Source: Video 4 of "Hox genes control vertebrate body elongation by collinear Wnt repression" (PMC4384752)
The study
The authors electroporate DNA into the precursors of the paraxial mesoderm (the tissue that forms somites), located in the epiblast of the anterior primitive streak, and test what posterior Hox genes do to cell ingression and body axis elongation.

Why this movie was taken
It compares over-expression of three Hox genes with a control. Four cultured chicken embryos are shown side by side, labelled left to right: control (H2B-Venus only), Hoxa9, Hoxc11, Hoxa13 (each Hox construct also carries ires2-H2B-Venus). Purple is bright-field; green is H2B-Venus, marking nuclei of electroporated cells and their descendants. Ventral view, anterior up, from stage 6 HH onwards. Wide-field 10× imaging, with focal planes collapsed and fields merged, and registered to correct drift. The printed clock runs from 00:01 to 18:01 (read as h:min), about 12 min per movie frame. No scale bar; panels sit at different heights and differ in brightness.

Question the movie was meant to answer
Does over-expressing each of these Hox genes change how the labelled cells ingress and how the body axis elongates, compared with control and with one another?

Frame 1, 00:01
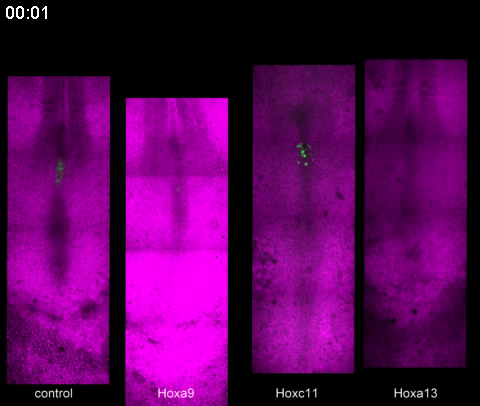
These embryos are building the trunk from front to back. Paraxial mesoderm precursors sit in the epiblast of the anterior primitive streak. Normally they undergo an epithelial-to-mesenchymal transition, ingress, and spread to either side as presomitic mesoderm, which later segments into somites. Meanwhile the node and streak regress tailward, and a reserve of precursors stays behind to keep supplying cells. Known work links motile posterior presomitic mesoderm to axis elongation, so ingression and elongation may be coupled. Posterior Hox genes normally switch on in sequence, and here precursors receive one prematurely or in excess, which tests whether it alters their exit from the epiblast and, with it, elongation.

At the start, the control's H2B-Venus nuclei form a compact midline cluster along the streak, behind the dense node region, with no lateral stream yet. Hoxc11 nuclei are similarly midline but fewer, brighter and more scattered. Hoxa9 shows only a faint trace and Hoxa13 no clear signal, perhaps because reporter is still accumulating; this says nothing yet about ingression. Paired segment-like bands flank the anterior midline in the control and Hoxa13 embryos but are not evident in Hoxc11, so the embryos may not be precisely stage-matched. Each must therefore be judged partly against its own start.

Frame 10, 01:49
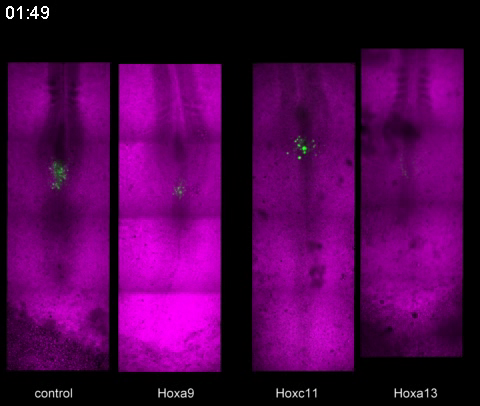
Precursors in the control and Hoxc11 embryos have begun to spread off the midline, probably the first ingression and sideways migration of prospective presomitic mesoderm. The control's compact strip of H2B-Venus nuclei has roughly doubled in width and brightened, while some Hoxc11 nuclei now sit well to either side of the streak, with the brightest still central. Because focal planes are collapsed, spreading within the epiblast, division and newly detectable reporter could also widen the clusters.

Hoxa9 cells now form a small midline cluster, emerging gradually in place as reporter accumulates, so its narrowness cannot yet be read as blocked ingression. Hoxa13 cells come up differently: two very faint rows flank the streak, with a gap along the midline, and together span at least the width of the control's cluster. They may be ingressed mesoderm or targeted epiblast beside the streak, and collapsed planes cannot tell these apart.

The axis keeps maturing meanwhile: segments sharpen in the control and Hoxa13 embryos, and neural-fold-like lines appear ahead of the node in Hoxc11, which still looks younger. No elongation difference can be judged yet.

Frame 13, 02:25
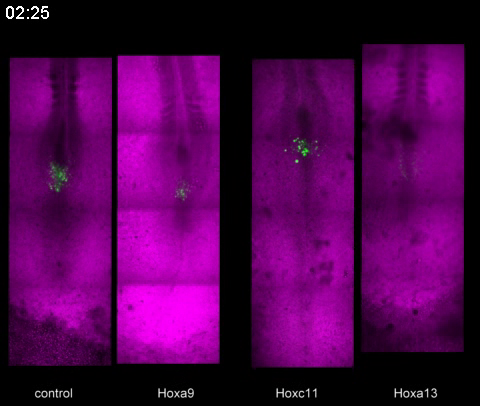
Precursors keep supplying cells off the midline, but slowly: 36 minutes is well under half the roughly 90 minutes a chick embryo takes to form one somite pair. The control's H2B-Venus cluster fills in and widens slightly while staying behind the node, as expected if a midline reserve persists while some cells leave. Hoxc11 cells spread by a similar fraction, about a quarter, with more nuclei now standing apart on both sides of their bright centre.

Hoxa13's two faint rows gain nuclei and brighten on both sides of the streak, around a midline that stays nearly empty. Some labelled cells therefore already lie lateral to the streak. That weakens any reading that Hoxa13 holds them all at the midline, but epiblast cells beside the streak would look the same as ingressed mesoderm here. Hoxa9 gains nuclei but stays compact.

Hoxa9 also has clearer segment furrows ahead of its node, so it is already segmenting. No elongation difference stands out yet.

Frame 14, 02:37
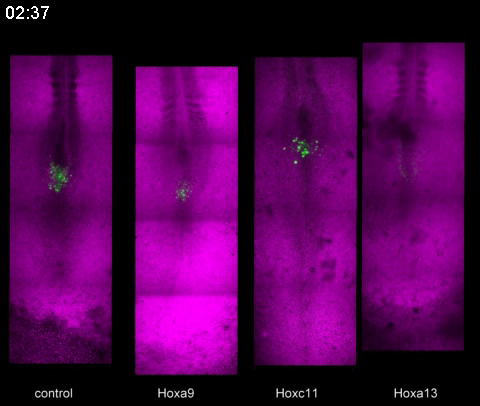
The precursors continue their slow exit from the streak, and little visible happens in 12 minutes, a small fraction of one somite cycle. No labelled population makes a coordinated move outward, which suggests that cells leave gradually rather than as one burst.

The Hoxa9 embryo itself barely moves: its segments, node and labelled cluster keep nearly the same spacing, and the jump of its image borders is a realignment of the field, not elongation. Its H2B-Venus nuclei are slightly clearer, probably from continuing reporter accumulation, but still gather around the midline behind the node.

Hoxa13 nuclei remain on both sides of the streak, so that lateral distribution was not a one-frame flicker, although when those cells ingressed is still unknown. The control keeps its dense midline group, and Hoxc11 keeps its bright central cells with a few lateral outliers. The frames still do not separate the four conditions in ingression or elongation.

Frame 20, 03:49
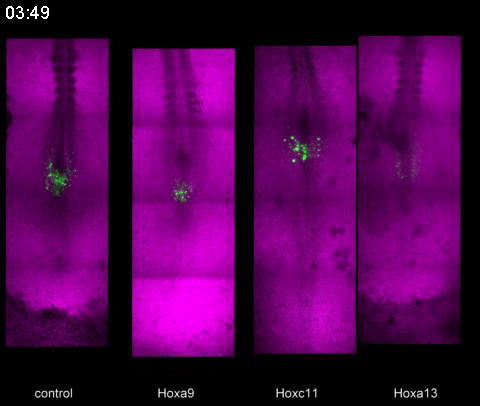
The control's precursors are now leaving descendants behind as the streak regresses. The labelled population has become a shallow horseshoe, with a dense midline group and scattered nuclei extending forward along both sides of the axis. This fits ingressed cells entering the paired presomitic mesoderm while a reserve keeps moving tailward, though collapsed focal planes hide the ingression itself.

The Hox populations differ mainly in distribution. Hoxa9 nuclei multiply or brighten but remain compact at the midline, with no clear forward arms yet. Hoxc11 keeps bright central cells while its lateral ones move a little farther out, so the group widens by about a fifth. Hoxa13's faint paired stripes become clearer, supporting a lateral position rather than confinement to the streak, in mesoderm or in the epiblast beside it.

The Hoxa9 segments now lie farther from its node, while its node and labelled cells stay closely spaced, so this axis is lengthening. Hoxa13's segments also draw away from its labelled cells by a similar amount. Hoxc11's neural-fold-like lines have drawn closer together.

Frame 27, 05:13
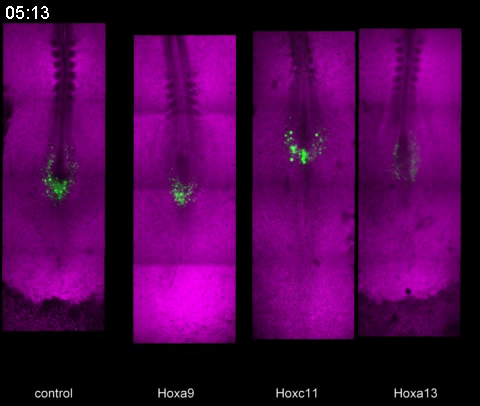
The control's precursors keep dividing between staying and leaving: a dense H2B-Venus midline group remains behind the node while the lateral arms of the horseshoe lengthen forward. The group moves farther from the segments, so the arms probably grow largely as ingressed cells are left behind in presomitic mesoderm by the regressing streak, with some migration of their own.

Hoxa9 cells now show the beginnings of the same pattern, with short forward arms on a compact cluster, so Hoxa9 does not abolish departure. Hoxc11 cells open from a patch into a U, with bright nuclei at the midline and along both flanks. That embryo now shows segments too, consistent with a later starting stage.

Hoxa13 cells instead form paired stripes around an almost empty midline. Either few labelled precursors remain in the streak, or few were targeted there or are detectable. Measured from its own segments, the Hoxa13 label recedes about two-thirds as far as the control's, and Hoxa9's a little farther than Hoxa13's. Over about one somite cycle these small differences do not establish slower elongation.

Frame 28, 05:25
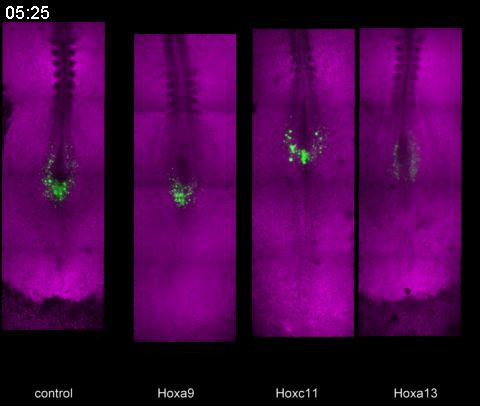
The four axes and their labelled precursors hold essentially the same arrangement over these 12 minutes, as expected for gradual ingression and regression across a small fraction of a somite cycle. The control keeps its dense H2B-Venus midline group behind the node with two forward arms. Hoxa9 cells keep their compact cluster with short arms flanking the back of the node, and Hoxc11 cells keep their U. Hoxa13 nuclei still form paired stripes around a nearly empty midline.

That persistence makes the Hoxa13 gap a stable feature rather than a chance frame, and no labelled cells visibly refill it from the streak. It still does not show whether its precursors left early or were sparsely labelled from the start. No embryo gains a resolvable distance between its last segments and its node. The darkening behind the Hoxa9 cluster comes from changed bright-field illumination, not from tissue remodelling.

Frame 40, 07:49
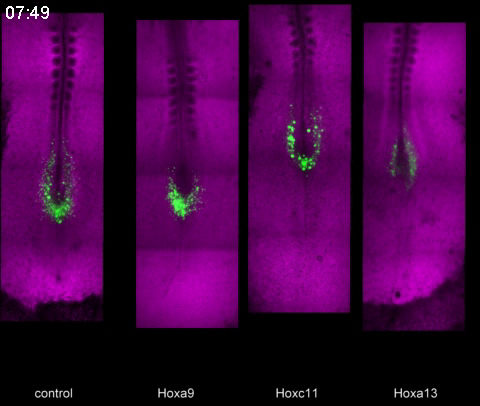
The control axis is elongating by laying down presomitic mesoderm behind newly forming segments. Its H2B-Venus horseshoe stretches into a long U with a small, dense midline tip moving tailward, so a precursor reserve persists while descendants are left along both flanks. Hoxa9 cells now follow suit: the compact cluster opens into a V, and the segment-to-cluster distance grows about three-quarters as much as in the control. Their arms stay shorter, from slower ingression or simply later labelling.

Hoxc11 cells also build longer arms behind a bright midline group, as their tail end draws away from the segments.

The Hoxa13 embryo keeps segmenting and elongating. Measured from its segments, its tail end recedes about as far as Hoxa9's, so a Hoxa13-specific slowdown is not yet evident. What sets it apart is arrangement: the paired stripes still frame a mostly unlabelled midline, and only one of them grows a faint tail. The newest segments close on the front of the label here as they do in the control, as expected when presomitic mesoderm matures. Sparse midline targeting and weak replenishment both remain possible.

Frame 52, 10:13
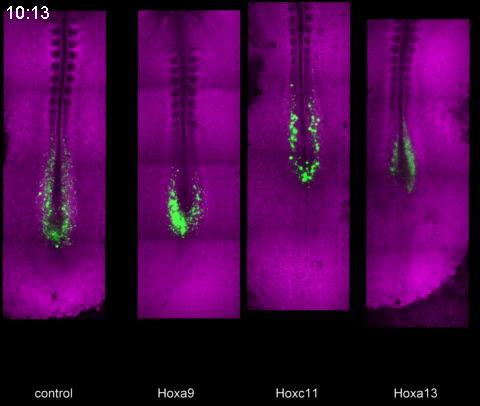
The control, Hoxa9 and Hoxc11 axes keep elongating as their precursors regress, while Hoxa13 now clearly slows. Measured from the somites, the labelled tail end recedes by similar amounts in control and Hoxa9, so this Hoxa9 embryo shows no elongation deficit over this interval. Hoxa9 cells stay packed in a dense midline cluster, heavier along one flank, even as their arms lengthen. The control's midline group loosens while nuclei line both flanks, as expected when descendants enter presomitic mesoderm.

Hoxc11 cells recede from their somites at least as far as the control's. Their midline group thins and sparse gaps separate it from the arms, perhaps because departing precursors are not fully replaced, although few cells were labelled.

Hoxa13's tail end recedes only about two-fifths as far as the control's over about one and a half somite cycles, and one flank mainly brightens, while somites are still added. This is the first good evidence for slowed elongation with segmentation preserved. Weak precursor supply could explain it, but ingression itself was not seen.

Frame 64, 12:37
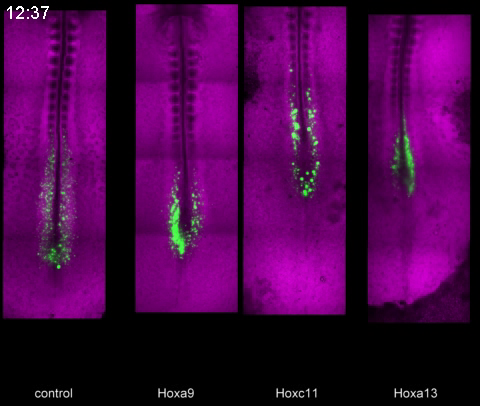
The control axis keeps extending as precursors regress and leave descendants behind. Its midline group thins while fine H2B-Venus nuclei spread along both flanks, with the most anterior nearing the newest somites. They are probably maturing through presomitic mesoderm, and division may be diluting their label.

Hoxa9 cells recede tailward about as far as the control's, and segments are added, so elongation looks intact over this interval. Their dense cluster stretches into a band along one flank beside a sparse opposite arm, probably reflecting uneven electroporation.

Hoxc11 cells at the tail loosen into separate nuclei, and the gap between them and the arms widens. Their tail end recedes from the somites by nearly nine-tenths of the control's distance, so this axis is at most slightly slower.

Hoxa13 stripes brighten while their tail end recedes less than half as far as the control's over about one and a half somite cycles, and their midline stays nearly unlabelled. That supports slow elongation with few labelled precursors in the midline, without showing when, or whether, the flanking cells ingressed.

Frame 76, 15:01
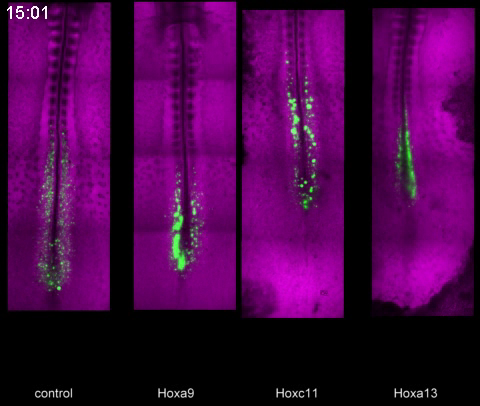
The control axis keeps elongating as its precursors regress. Measured from its somites, the labelled tail tip recedes farther than in any Hox embryo. Its midline group loosens as nuclei populate both flanks, and the most anterior labelled cells lie alongside the newest somites, consistent with presomitic mesoderm maturing in place.

Hoxa9 cells recede only about two-thirds as far from their somites, so "intact" elongation is now less secure. Their dense band steadily pulls apart into clumps, probably through tissue stretching rather than segmentation, since the breaks lie well behind the newest somites.

Hoxc11's tail end recedes about three-quarters to four-fifths as far as the control's, its arms drawing away from a sparse tail group. That argues against an arrest.

Hoxa13 stripes narrow toward the axis and lengthen. Their front keeps level with the same somites, so the added length lies behind, where the tail end recedes roughly half as far as the control's, extended by a few faint nuclei. The mesoderm may therefore be converging and extending modestly, but the midline remains poorly labelled, so weak precursor replenishment remains plausible but unproven.

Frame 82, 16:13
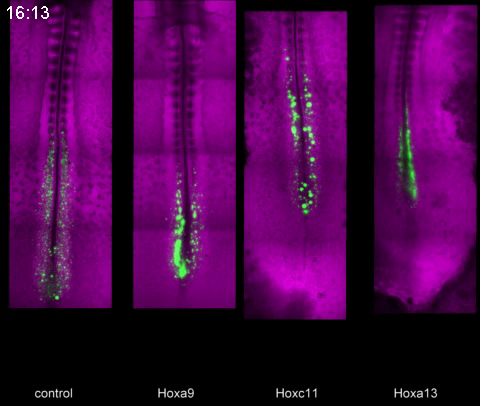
The control and Hoxa9 axes keep elongating, while Hoxa13 continues at about half the control's pace. Measured from their somites, the labelled tail ends of control and Hoxa9 recede by similar amounts in under one somite cycle, so Hoxa9's lag over the previous interval was not sustained. Its bright band thins, and the break between its scattered anterior clumps and its rod-like posterior part widens slightly, while the rod still touches the tip clump. Some cells are probably being left in presomitic mesoderm while others follow the regressing streak. The control's tail group dims and loosens, probably through departure and label dilution, but keeps moving tailward.

Hoxc11's tail end recedes a little less than the control's, as its few tail nuclei draw away from the arms. Those cells are therefore still carried with the regressing tail, though sparse replenishment of the arms remains possible.

Hoxa13's tail end draws back slowly from its somites, while the front of its stripes stays level with them. Their midline is not refilled, which continues to fit poor precursor replenishment without showing when those cells left.

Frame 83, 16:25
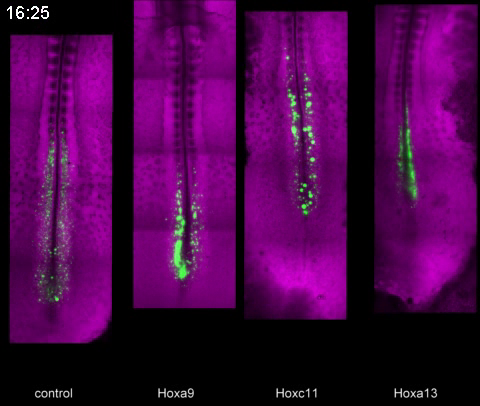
The axes change very little over these 12 minutes, as expected for continuous regression and gradual cell departure across a small fraction of a somite cycle. Control cells keep their long paired arms and loose tail group, whose tip recedes only slightly from the somites; the large jump of that panel's border is the imaged field being moved to follow the tail, not a burst of elongation.

The new view does show unlabelled axial tissue continuing behind the control's last H2B-Venus nuclei as a short, dense midline band, probably residual streak. The labelled end therefore marks the targeted precursors and their descendants, not the end of the embryo, so its movement is an indirect measure of elongation.

Hoxa9 cells keep the gap in their dense band, Hoxc11 cells their sparse tail group, and Hoxa13 cells their narrow stripes around a poorly labelled midline. None of the earlier comparisons changes.

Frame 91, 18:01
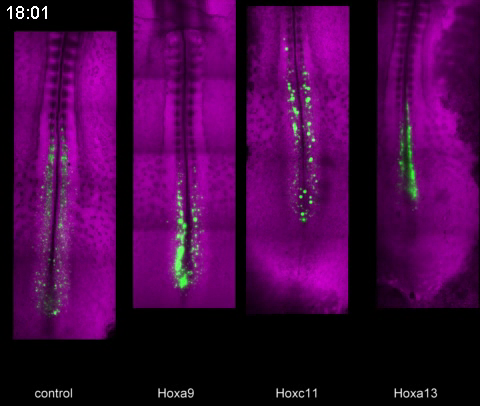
The trunk keeps elongating in all four embryos over about one somite cycle, most in the control. The control's tail tip recedes steadily from its somites as the streak regresses, Hoxc11's about four-fifths as far, and Hoxa9's only about half as far, a late lag in one embryo. Tissue stretch probably pulls Hoxa9's tip clump farther from its dense band. Hoxc11's tail nuclei thin out as the gap to the arms widens, consistent with departures outpacing replacement.

Hoxa13's tail end also recedes about half as far as the control's and its midline remains mostly unlabelled, so few labelled precursors appear to be feeding its presomitic mesoderm. Published chick work reports that posterior Hox genes slow elongation by repressing Wnt signalling and that excess Hoxa13 delays mesoderm ingression [PMC12273642]; that could slow supply here, but neither the pathway nor individual exits are visible. Since 07:49 Hoxa13 has lengthened about half as much as the control, against roughly four-fifths in Hoxa9 and Hoxc11, so it alone is clearly slower, with ingression timing unresolved.

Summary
Paraxial mesoderm precursors in the anterior streak feed cells into presomitic mesoderm as node and streak regress tailward. Segmentation consumes that tissue at its front, so axis growth depends on continued supply and posterior tissue movement.

At 00:01, labelled control and Hoxc11 cells lay near the midline; Hoxa9 and Hoxa13 reporter was barely detectable. By 01:49, faint Hoxa13 nuclei already flanked the streak. By 07:49, control cells formed a long U, with descendants along both flanks and a midline reserve behind. Hoxc11 cells formed a similar U, while Hoxa9 cells made a shorter, denser V.

From 07:49 to 18:01, the labelled domain more than doubled in length in control, Hoxa9 and Hoxc11. In Hoxa9, much label stayed in a dense posterior band; in Hoxc11, the tail group thinned. Hoxa13's paired stripes lengthened about half as much as the control's domain. From about 10:13 their front stayed level with the same somites, so they grew at the tail. Somites formed in all four embryos.

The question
Partly. Measured from the somites, Hoxa13's labelled tail end receded about half as far as the control's between 07:49 and 18:01, and slowed clearly only after 07:49; its midline stayed poorly labelled. The same Hoxa13 embryo also elongated about half as much as a mutant-Hoxa13 control in a companion recording. Hoxa9 shows a compact posterior population and short arms (02:37 to 18:01), compatible with delayed ingression, and receded about four-fifths as far as control, lagging mainly after 12:37. Hoxc11 receded slightly more than four-fifths as far, with no early lag, and about three-quarters as far as its own mutant control in a companion recording.

Hoxa13 is therefore strongest, but a graded Hoxa9-to-Hoxc11-to-Hoxa13 effect is not established here. Collapsed focal planes hide ingression itself, so Hoxa13's stripes could be mesoderm or epiblast beside the streak, and its empty midline could reflect early exit, altered ingression or sparse targeting. Published work on excess Hoxa13 in chick reports delayed ingression [PMC12273642]. Each condition has one embryo, with unequal labelling and starting stage.

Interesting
1. Hoxa13's axis slows although only some cells are visibly labelled, while somites keep forming, about six more pairs after 07:49, much as in the control. The distance from newest somite to labelled tail end grows little, whereas the control's lengthens markedly. Elongation and segmentation may be partly separable, with the mosaic cells affecting their neighbours. The pattern is fairly clear, its cause uncertain. Track unlabelled cells and count somites across many embryos, varying the targeted fraction.

2. Hoxa13 cells end in narrow stripes hugging the axis, unlike the control's broader spread (18:01). They might disperse poorly, remain in the epiblast or include neural cells. Moderate confidence in the pattern, low in any explanation. Section the embryos, stain for Sox2, Tbx6 and laminin, and track motility.

3. Hoxa9 cells remain in a dense one-sided band that breaks into clumps (15:01, 18:01). Cohesion or retention in the epiblast could explain this, but uneven electroporation is a strong alternative. Low confidence. Co-electroporate a differently marked control population, then compare positions and cadherin levels, or transplant Hoxa9 cells into control embryos.

